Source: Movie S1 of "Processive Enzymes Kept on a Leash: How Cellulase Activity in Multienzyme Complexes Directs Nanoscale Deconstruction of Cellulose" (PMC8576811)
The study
The authors use real-time atomic force microscopy (AFM) in liquid to compare how cellulose-degrading enzymes act on single cellulose fibers, either assembled on a scaffold protein (the cellulosome) or as separate, dispersed enzymes. There are no cells in the movie. The fibers are bundles of twisted microfibrils from the bacterium Acetobacter xylinum, released by ultrasonication and adsorbed on flat graphite.

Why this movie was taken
It is the recording with the native, intact cellulosome, purified from Clostridium thermocellum grown on cellulose. It is a single-panel AFM height map, with no fluorescent marker: false colour gives height, from black/dark blue (low) through orange to white (high), with the colour bar labelled 25 nm. The printed clock (h:min:s) runs from 00:00:00 to 03:05:15. Scale bar 200 nm; its drawn length differs between the first and last frames, so the magnification is not constant. Imaging in the study ran at about 0.05–0.50 frames per second; many file frames are repeats.

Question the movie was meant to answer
In the presence of the cellulosome, does the fiber's shape or height change over time, and if so where, when and in what manner?

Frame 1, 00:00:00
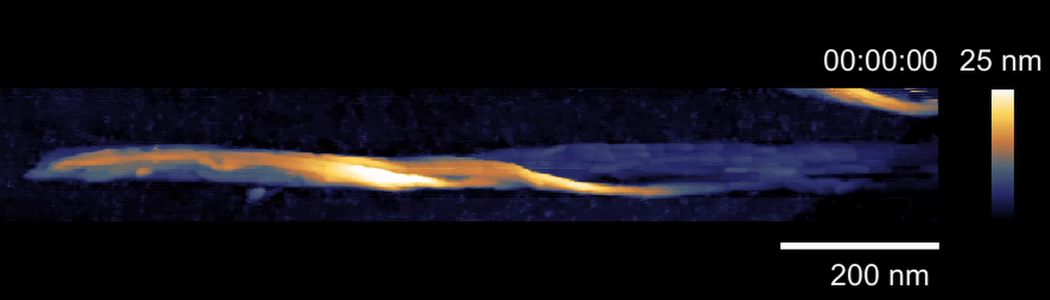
The system is a crystalline solid being attacked by a very large enzyme complex. Bacterial cellulose consists of glucan chains packed into microfibrils, which bundle into a twisted ribbon, so enzymes can reach only exposed surface chains and chain ends. In the *C. thermocellum* cellulosome, a scaffold protein carries a cellulose-binding module and a row of cohesins that hold the dockerins of many enzymes. Endoglucanases cut within chains and exoglucanases run along them releasing mainly cellobiose, so complementary activities work side by side on one patch. The recording asks whether this clustering erodes the fiber locally or along its whole length.

At the start, the fiber is still substantial and continuous for over a micrometre, from a tapered free end to beyond the imaged area. Its microfibrils are bundled unevenly: where the ribbon twists over itself it reaches 25 nm, the top of the height scale, so early losses there would be hidden. An oblique ridge, still about 23 nm tall, slopes down into a broad, flat sheet only about 3 nm high, where microfibrils probably lie splayed on the graphite. A second fiber enters at the edge. A small particle beside the thick part could be a cellulosome or a cellulose fragment; height alone cannot identify it. One frame cannot show degradation, so these uneven heights are the baseline.

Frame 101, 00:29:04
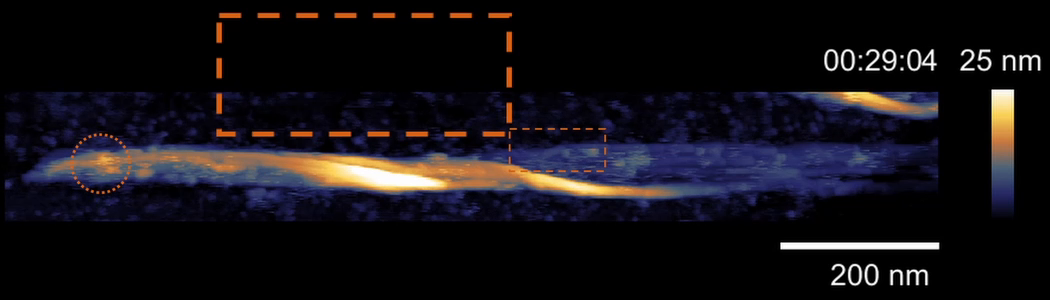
Cellulosomes are probably binding to the cellulose, but no lasting loss of material can be seen yet. Within about 7 min, small particles dot the graphite and low, streaky bumps appear on the splayed microfibril sheet, which was smooth at the start. The streaks suggest loosely held or flexible complexes that move as the tip passes, although tip disturbance could add to them. Most bumps come and go, but one on the far part of the sheet is present at both 25 and 29 min, as expected for a complex anchored by its binding module.

Near the tapered end, a bump rises 3-4 nm above the ridge from about 24:27, where the authors' circle marks it, and is still there at 29:04. Staying nearly in place for almost 5 min fits a firmly held multi-enzyme complex, although a lifted microfibril could look similar. The ridge around it keeps its height of about 14 nm, so this site is occupied rather than eroded. The thick twist and oblique ridge also keep their profiles. Binding alone therefore does not show productive cutting.

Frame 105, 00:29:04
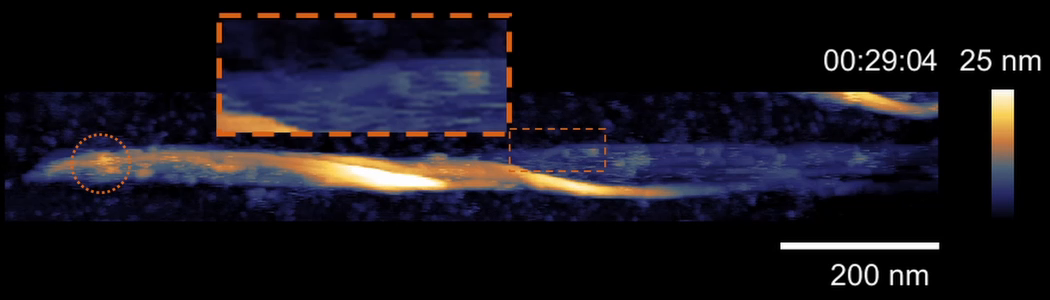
The cellulose does not change here, because this is the same instant at 29 min with the boxed edge of the splayed microfibril sheet now enlarged. The larger view supports the idea that complexes are sitting on the sheet: two separate bumps lie just inside its margin, the taller one standing several nanometres above the surface and roughly 15–20 nm across, in the size range reported for compact cellulosomes, though the tip broadens such objects. Their streaked outlines fit a flexible scaffold, held by its binding module while its enzyme-bearing arms shift under the tip. A loosened microfibril end could look similar.

The sheet beneath and beside them is still continuous, and its border with the graphite is unbroken, with no pit or notch next to either bump. This patch is therefore a baseline before any visible erosion. If these are working cellulosomes, the sheet should later thin or break near them.

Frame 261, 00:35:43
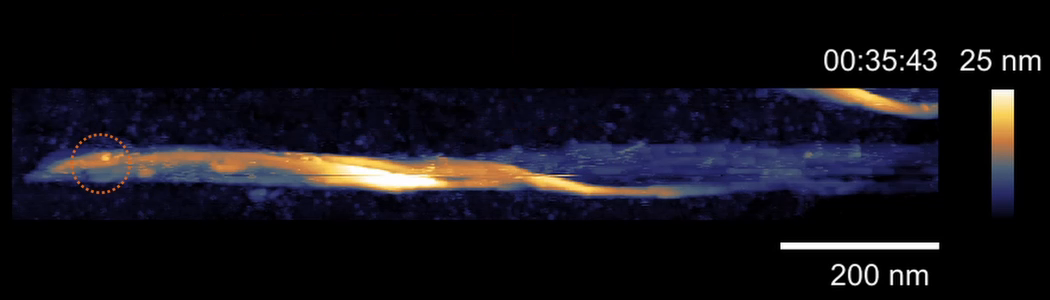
The first lasting loss of cellulose appears on the outer slope of the oblique ridge, where a complex, probably a cellulosome, has been sitting. From 31:02 to 33:39 a bump stays on the crest there, then moves about 35 nm up the ridge toward the twist by 34:58. Behind it, a stretch roughly 60 nm long sinks by 2-3 nm by 35:43, while the taller upper ridge loses only 1-2 nm and the low tail beyond keeps its height. Clustered endo- and exoglucanases stripping neighbouring surface chains would produce such a local dip, although a loosened microfibril settling onto the graphite could also lower it.

On the nearby splayed sheet, a bump roughly 20 nm across is prominent by 31 min, then flattens, and by 33:39 a smaller one lies about 30 nm closer to the free end, where it remains until 34:58. One complex that releases and regrips, or one leaving and another landing, would look the same. The sheet left behind stays continuous, so occupancy there has not become erosion.

Streaky bumps also gather on the flank of the thick twist, most strongly around 32 min, then fade; transient binding or loosened microfibrils could explain them. Near the free end, the bump on the ridge persists through the whole interval above an intact crest, so long residence alone does not guarantee cutting.

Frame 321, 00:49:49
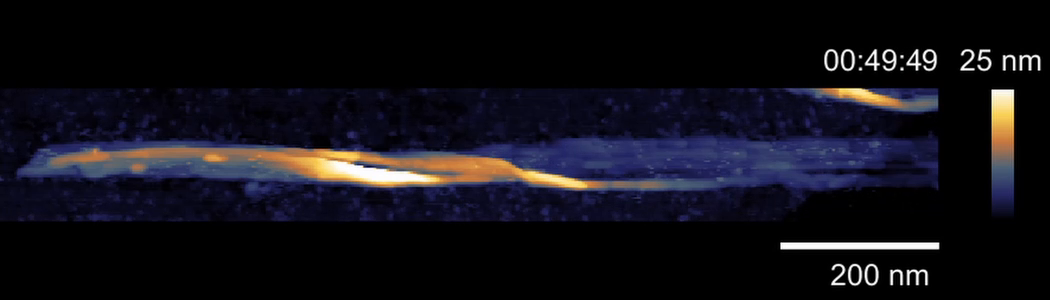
The thick twist is starting to split lengthwise. Only a faint seam separated its tallest strand from the one beside it at first. By 43:59-44:39 a short, low slit lies between them, and from 47:32 to 49:49 it persists as a longer cleft while both strands remain continuous. Cellulosomes have probably loosened or removed chains where the bundles meet, letting them part. The tip tracks poorly beside steep walls, and the scan turns coarser at 47:32, so the cleft's exact width is uncertain.

The loss on the outer slope of the oblique ridge also lasts. It deepens until 40:04, when the crest there is about 5 nm below its early height, then holds through 44:39. The tall part of the ridge now ends in a step instead of a smooth slope, so chains were removed or a microfibril came off from one short stretch only.

Visiting complexes behave differently from one another. The bump near the free end has gone by 40:04, after about 13 min, and leaves no pit. A tall bump on the sheet at 41:22 is gone by 44:39, whereas another, circled on the ridge, stays nearly in place from 43:59 to 49:30, as a firmly bound complex would. At 49:30 small bumps also appear at the end of the broad bundle, close to where it joins the ridge, and are no longer distinct at 49:49.

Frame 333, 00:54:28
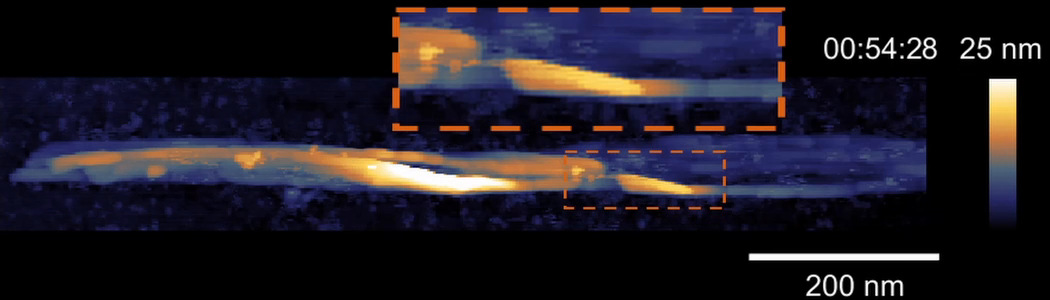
The cellulose has now been cut across locally, where the broad microfibril bundle runs into the oblique ridge. The two were joined at 49:49. By 53:19 a narrow notch separates them, and it deepens and widens along the lower flank through 54:28, while the ridge beyond keeps most of its height. Cellulose still about 12 nm high spans the gap, so only the upper layers are severed.

Such a sharp cut fits clustered enzymes: endoglucanases probably nick neighbouring chains and exoglucanases strip the new ends before they can re-pair with the crystal. Small bumps lay on this bundle end at 49:30, just before the gap was seen, and again at 53:42; at 54:28 one about 15 nm across sits by the cut edge. Complexes therefore visited this spot before and during cutting, although none can be shown to have made the cut. Strain released in the bent ribbon, or tip force, could help open the gap.

The lengthwise cleft in the thick twist persists, supporting real splitting. Much of the fiber otherwise keeps its height, so degradation remains local.

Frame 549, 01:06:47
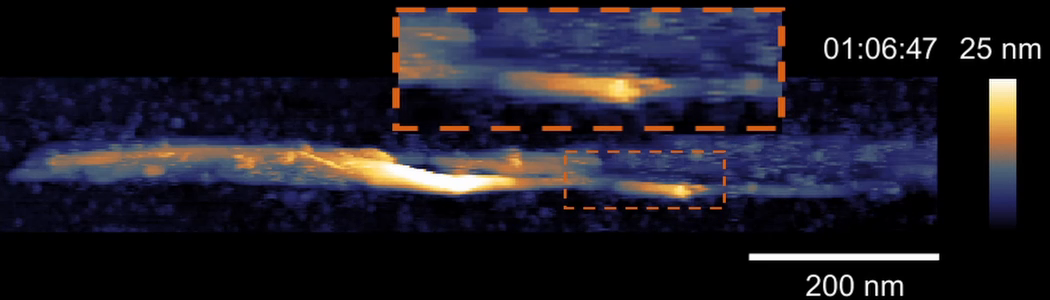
Cellulose beside the cut now comes down on both sides, so attack is probably spreading from the new ends. The loss on the oblique ridge starts at its cut end: by 55:37 that end has dropped by about 4 nm while the far end is still about 20 nm tall, and by 56:46 the whole ridge is lower. It stays reduced from 59:32 to 01:03:21, rising from about 11 nm at the cut to 17 nm at the far end, although uneven scan lines exaggerate the first drop. The bundle end facing it lowers from about 15 to 12 nm by 58:47 and then holds, while thin lower layers still span the gap. This fits exoglucanases stripping freed chains from the new ends. The ridge's sudden step suggests that a loosened microfibril also detached or collapsed flat, perhaps helped by the tip.

The bump by the cut is gone at 56:46, consistent with a transient complex. Another, on the bundle farther from the cut, stays nearly in place from 59:32 onward. From 01:04:53 a lump sits on the ridge remnant: at its far end first, bulging over the lower edge at 01:05:39, and compact near the far end again at 01:06:47. This could be a moving cellulosome or shifting loose cellulose. The far sheet looks patchier, but noisier imaging makes its erosion uncertain. The thick twist remains at or above the top of the height scale.

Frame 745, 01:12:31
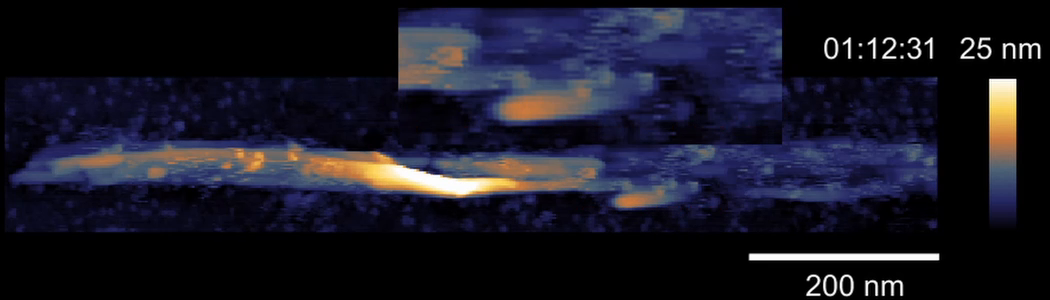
The severed ridge remnant now comes off the fiber, so local cutting releases a whole cellulose fragment rather than only thinning the surface. A lump changes place on it, lying over its flank nearer the cut at 01:07:33, absent at 01:08:19, at the far end at 01:08:42 and near the middle at 01:09:51; it could be a cellulosome regripping, or loosened microfibrils shifting. At 01:09:51 the remnant's low cut end also stands up abruptly, from about 12 to 17 nm, and stays high until 01:11:22. The remnant has probably lost its hold at that end and lifted or rolled, although a complex spread over or under it could raise it too.

At 01:11:45 the remnant appears as two prongs at its cut end, divided along a straight scan line, so it is most simply one piece that moved in mid-scan. By 01:12:08 it lies about 10 nm aside on the graphite, lower than before, with a faint tail toward the sheet. The thin layers that bridged the lower flank are gone. Enzymes probably cut the last tethers, and the tip may then have pushed the piece.

The facing bundle end hardly recedes, so stripping there has stalled. A bump near that end from 01:11:45 may be a cellulosome or debris.

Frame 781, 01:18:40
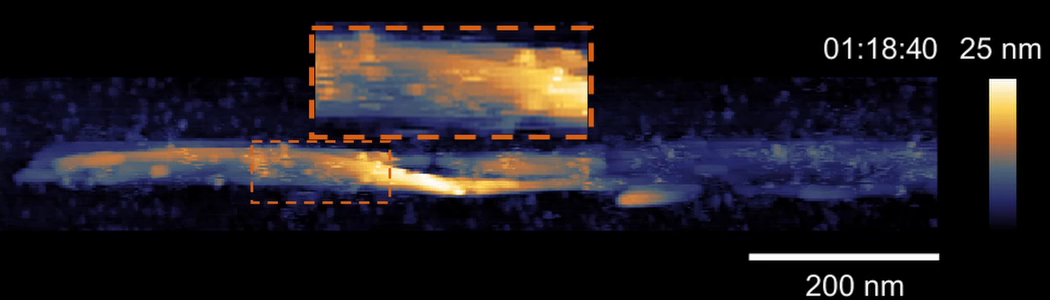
Cellulosomes are probably now working on the arm between the free end and the thick twist, while the twist itself begins to lose height. The circled bumps, already present at 01:12:31, stay within the same short stretch through 01:16:20, then become indistinct by 01:18:40. A multi-enzyme complex held by its binding module could linger this way and then flatten or leave. Taller lumps come and go on the twist's near shoulder from 01:14:26, strongest around 01:17-01:18, and could be complexes or loosened microfibrils. The boxed arm remains continuous, so no cut has followed yet.

From 01:14:49 to 01:15:34 the tallest strand of the twist drops on its side toward the severed bundle, from the 25 nm ceiling to about 20-21 nm over some 30 nm, and it stays so. A thin streak runs along the lower flank of the twist in the same scans, as a microfibril pulled loose under the tip might appear. Chain removal probably contributes, but a loosened strand could also untwist and settle.

The severed remnant keeps its place and length, so it has adsorbed again on the graphite. Bumps on the facing bundle come and go without clear recession of its end.

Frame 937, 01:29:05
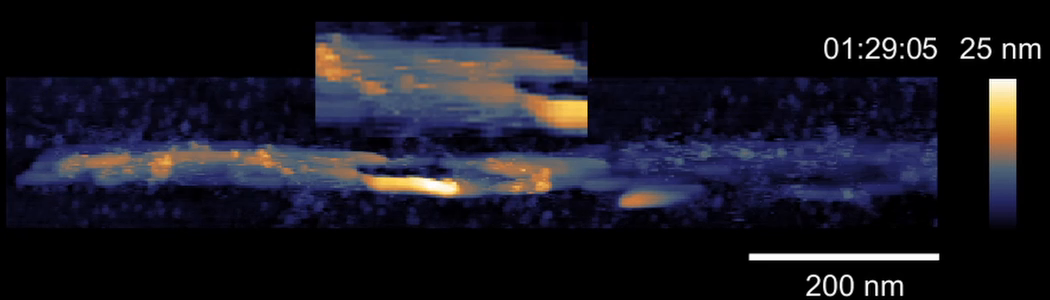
A mobile complex, probably a cellulosome, seems to move from the twist's near shoulder toward the free end as the shoulder comes down. A lump hugs the shoulder until 01:21:52, then lies well along the boxed arm at 01:23:28 and farther still at 01:24:16. By 01:29:05 raised material remains only near the box's far edge, roughly 80-90 nm away. Behind it, the shoulder falls by 4-6 nm, about a quarter to a third of its height, and stays low, and the lengthwise cleft extends into the arm. This links a complex's position with lasting loss. It fits enzymes removing layers as the scaffold regrips, although part of the drop is the lump itself leaving, and separate complexes or a peeling microfibril could look similar.

The twist's other flank is also eroding. Its tall strand along the lower edge is interrupted by 01:21:04, where the crest has sunk from about 20 to 14 nm, and its outer part then sinks by several nanometres, leaving a tall block about 100 nm long with low material on both sides. This block probably resists because its chains are densely packed. The displaced remnant hardly changes.

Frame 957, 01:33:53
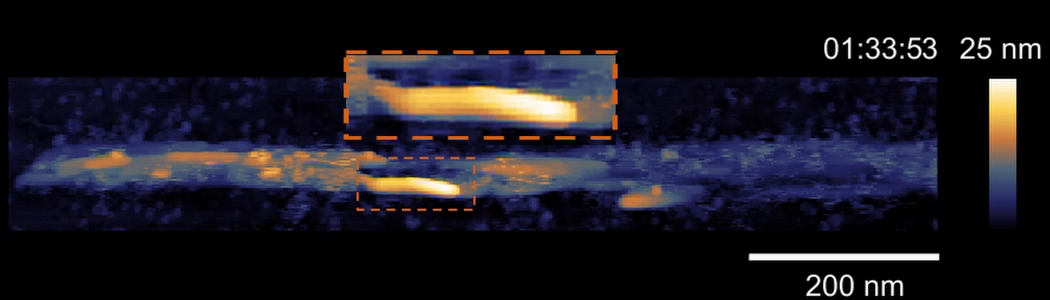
The tall block left from the thick twist is resisting attack while complexes, probably cellulosomes, keep sampling the weaker cellulose around it. The boxed block keeps its roughly 100 nm length, both ends and most of its height through 01:33:53. Tight packing probably leaves few chain ends or loose surface chains for enzymes to grip, so any loss should begin at its ends or flanks. Its slightly lower end toward the free tip is too small a change to call erosion.

On the neighbouring severed bundle, a tall lump at 01:29:05 breaks up by 01:30:41. Another appears nearer the bundle's middle at 01:31:29 and is gone by 01:32:17, without an obvious new cut. These brief stays suggest binding without productive cutting, or shifting loose microfibrils. By 01:33:53 a compact bump sits on the displaced remnant, and streaky lumps are again visible on the arm near the stripped shoulder. The remnant is therefore probably still accessible to complexes, although it has not visibly shortened.

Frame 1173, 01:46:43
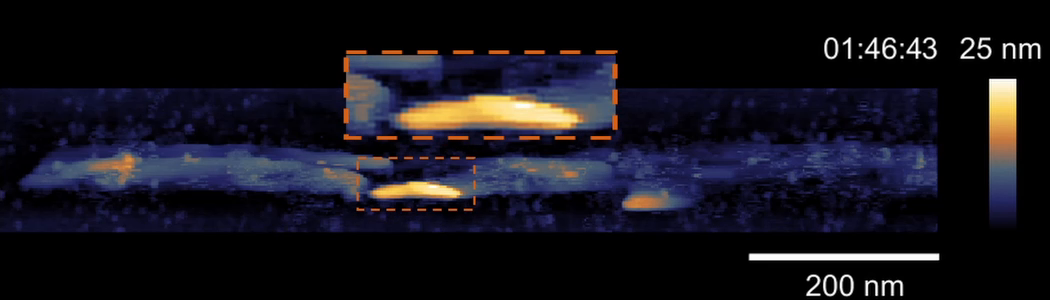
The resistant block has now been severed from the arm leading to the free end, so attack has exploited a weak junction rather than the packed middle. A sloping bridge of cellulose still joins them at 01:38:42. By 01:40:19 it is gone: the block has a rounded end, set several nanometres sideways, with a gap of about 10 nm that persists. The block's slightly lower end was therefore probably a vulnerable joint. Cellulosomes probably cut its last chains within these 97 s, and released strain or the tip shifted the freed end.

The block itself remains roughly 95 nm long, but between 01:44:19 and 01:46:43 its top lowers and the end at the new gap thins. The arm and severed bundle also drop by about 2 nm, while the displaced remnant does not, which argues against a pure height-scale shift. Much of this may be departing complexes as well as lost cellulose. A lump, possibly a cellulosome, lingers near the arm's tapered end.

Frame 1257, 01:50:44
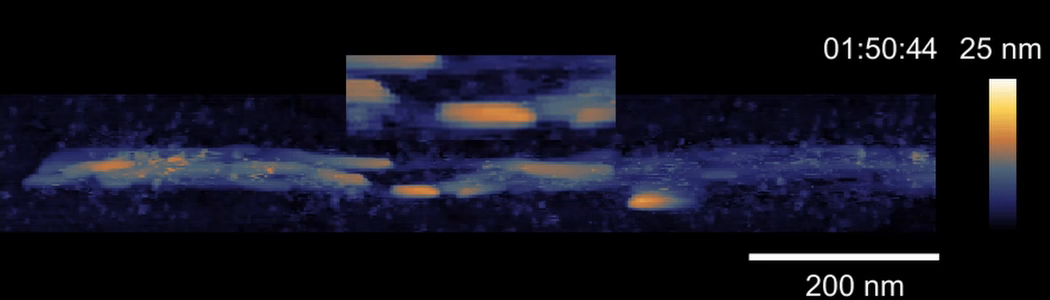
The block that had held out for over an hour is now being consumed quickly, losing nearly half its length and about a third of its height in four minutes. Loss starts at the end facing the severed bundle. A tall lump, probably a cellulosome, bulges over that half at 01:47:31, and by 01:49:08 that end has pulled back about 25 nm, leaving a low stump beyond a gap.

A bulge then crosses the block's middle at 01:48:20, and a small one sits near its arm-side end at 01:49:56. By 01:50:44 that end has receded about 15 nm, leaving a block roughly 50 nm long. Loss following the bulge fits one complex moving along and stripping chains from both cut ends, though several complexes, or the tip sweeping away loosened pieces, could also explain it.

The displaced remnant keeps its height, so this is not a height-scale shift. My "resistant" block was therefore protected only until its ends were opened.

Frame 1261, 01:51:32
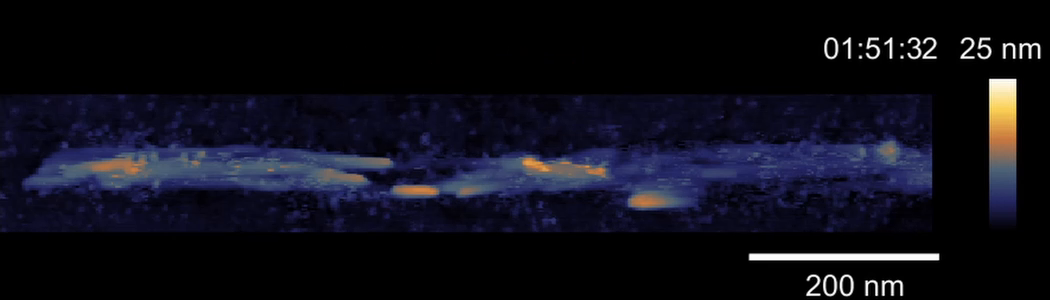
Cellulosomes have probably shifted onto the severed bundle, while the neighbouring block, which was being eroded quickly, pauses for these 48 s. Two lumps, each about 20–25 nm long, now stand a few nanometres above the bundle's formerly smoother crest. One sits on its shoulder toward the block, the other at the end facing the original cut, and thin raised streaks along one margin lie between them. This fits two complexes, or one flexible complex moving during the scan, gripping where packing is disturbed and chain ends are probably exposed. Microfibrils peeling up from the bundle could look the same.

The crest between the lumps keeps its height, so binding has not yet become clear loss; the cut end may be several nanometres shorter, but one frame cannot establish that. The block holds at roughly 50 nm, so its erosion comes in bursts. The displaced remnant is unchanged, and a streaky bump newly visible on the far sheet may be another visitor.

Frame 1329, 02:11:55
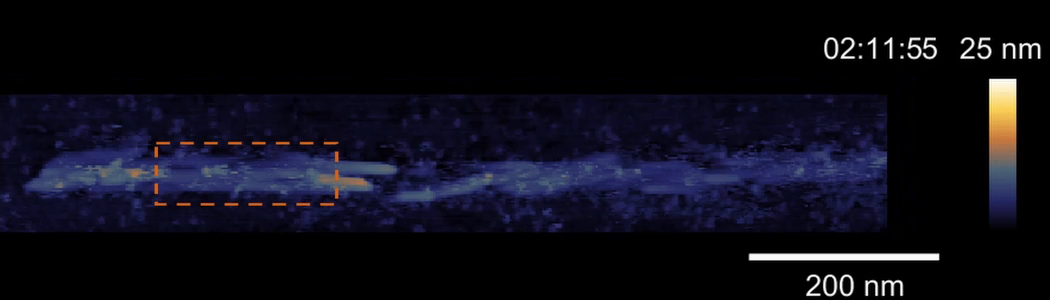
The severed bundle loses its tall crest first, soon after the binding seen at 01:51:32. Lumps still change place on it until 01:53:56; by 01:54:44 they are gone and the crest has dropped from about 12 to 8-9 nm, while the block nearby keeps its height, so this is not a height-scale shift. Cellulosomes probably stripped the crest and left, although loosened microfibrils may also have detached.

The displaced remnant, stable for about 40 min after its severing, then wastes away in place over four minutes. Bumps lie on it at 01:53:56; its height falls from about 14 nm through 12, 10 and 8 nm, its length shrinks from about 63 to 43 nm, and by 01:57:56 nothing is left. This stepwise loss favours digestion over sudden release from the graphite.

The block holds roughly 50 nm until 02:09:30, thinning only from about 15 to 13 nm, then collapses to a low strip by 02:10:18. In that same scan a tall lump stands about 30 nm from its former end, so a complex may have just worked there. Long pauses between rapid losses suggest that enzymes must first open an attack site.

The arm's paired cut ends persist, but its boxed middle is lower, with short slits between strands. Short-lived bumps there suggest complexes are now working on it. The far sheet thins little despite repeated visitors.

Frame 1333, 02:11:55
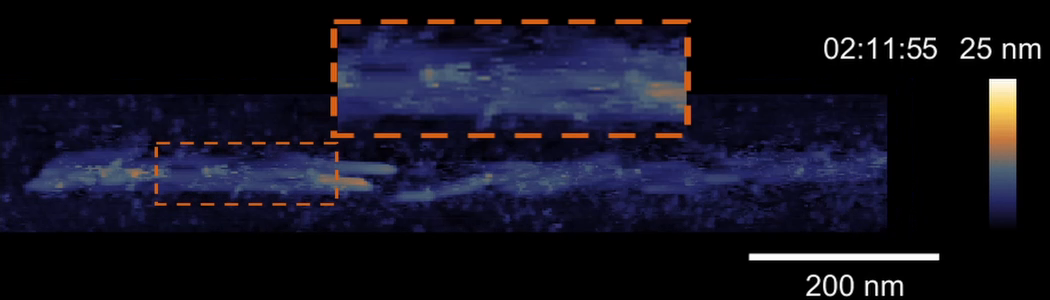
The cellulose does not change here: this is the same instant, with the boxed middle of the arm enlarged. The arm is now a low, layered bundle, mostly well under half the height scale. Its strand toward the vanished block is still clearly taller, about 12 nm, and steps down to roughly 7 nm where it enters the box, so material has probably been lost from the middle while that cut end is spared.

Lengthwise splitting is only partial. A narrow slit about 20-30 nm long shows clearly, its floor stays above the graphite, and cellulose continues around it, so the upper microfibrils have only begun to part.

Small bumps, mostly 7-10 nm across, sit beside the slit, by the step and on the lower margin, with a broader patch near the free-end side. They could be flattened cellulosomes, parts of them or frayed microfibrils. No crosswise cut interrupts the arm, making this the baseline for later thinning or breakage.

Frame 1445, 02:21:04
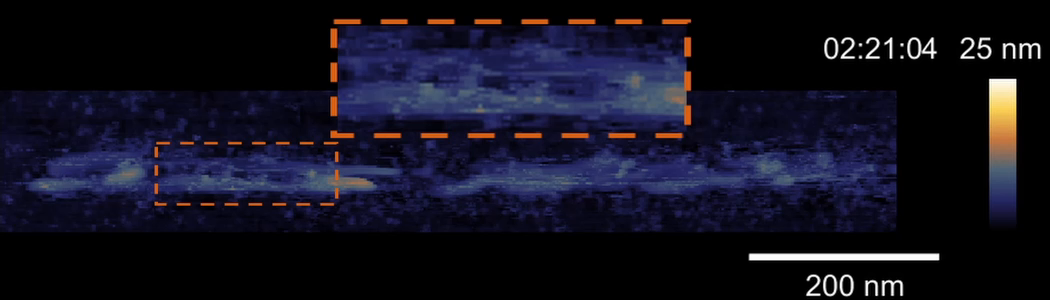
The arm is now being thinned and weakened across several sites, and its free-end piece seems to be separating from the boxed middle. A tall lump, probably a cellulosome, stays within a short stretch just outside the box from 02:11:55 onward, standing highest around 02:13:31. Beside it, the cellulose that joined the two parts sinks, and from about 02:18 a low gap of roughly 10-15 nm lies there. A complex lingering next to new loss fits local cutting, though a loosened microfibril could form the lump and noisy scans hide thin tethers.

Inside the box, the cellulose drops on one side of the former slit by 02:21:04, leaving the opposite margin as the tallest strand. At the arm's older cut end, the longer prong thins while its neighbour stays tall, so microfibrils only nanometres apart erode unequally. The block's low strip nearest the arm is gone by 02:14:19, widening that gap to about 40 nm.

Two new lumps on the far sheet at 02:21:04 show binding, not yet loss.

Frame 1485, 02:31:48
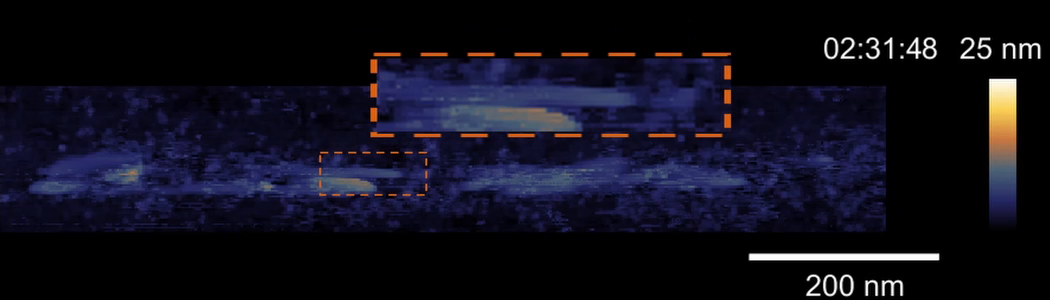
The arm's middle is probably being consumed sideways and downward while its paired cut ends are spared for now, leaving the arm close to falling into two pieces. Between the free-end piece and the cut end, the cellulose sinks unevenly and by 02:31:48 is only a low strip along one margin with a few small bumps. The enlarged prongs keep their lengths: the tall one stays blunt and the lower one reaches about 25 nm farther. Enzymes therefore seem to need loosened chains, not just a free end.

Across the gap, the remaining cellulose loses its thin tapered tip, with a bound lump in attendance. The tip is intact at 02:25:53; at 02:27:29 a lump about 4 nm above it sits on the tapered end, and by 02:28:17 both the lump and some 20-25 nm of the tip are gone. This is what a cellulosome cutting and stripping a thin end would leave, although a tip curling up and breaking off could look the same. Another tall lump, farther back at 02:29:54, is gone by 02:31:48 without a new cut.

The lump beside the free-end gap has now stayed in place for about 20 min at roughly 10 nm, after standing near 15 nm early on. It could be a firmly bound complex or the frayed end of a cellulose strand.

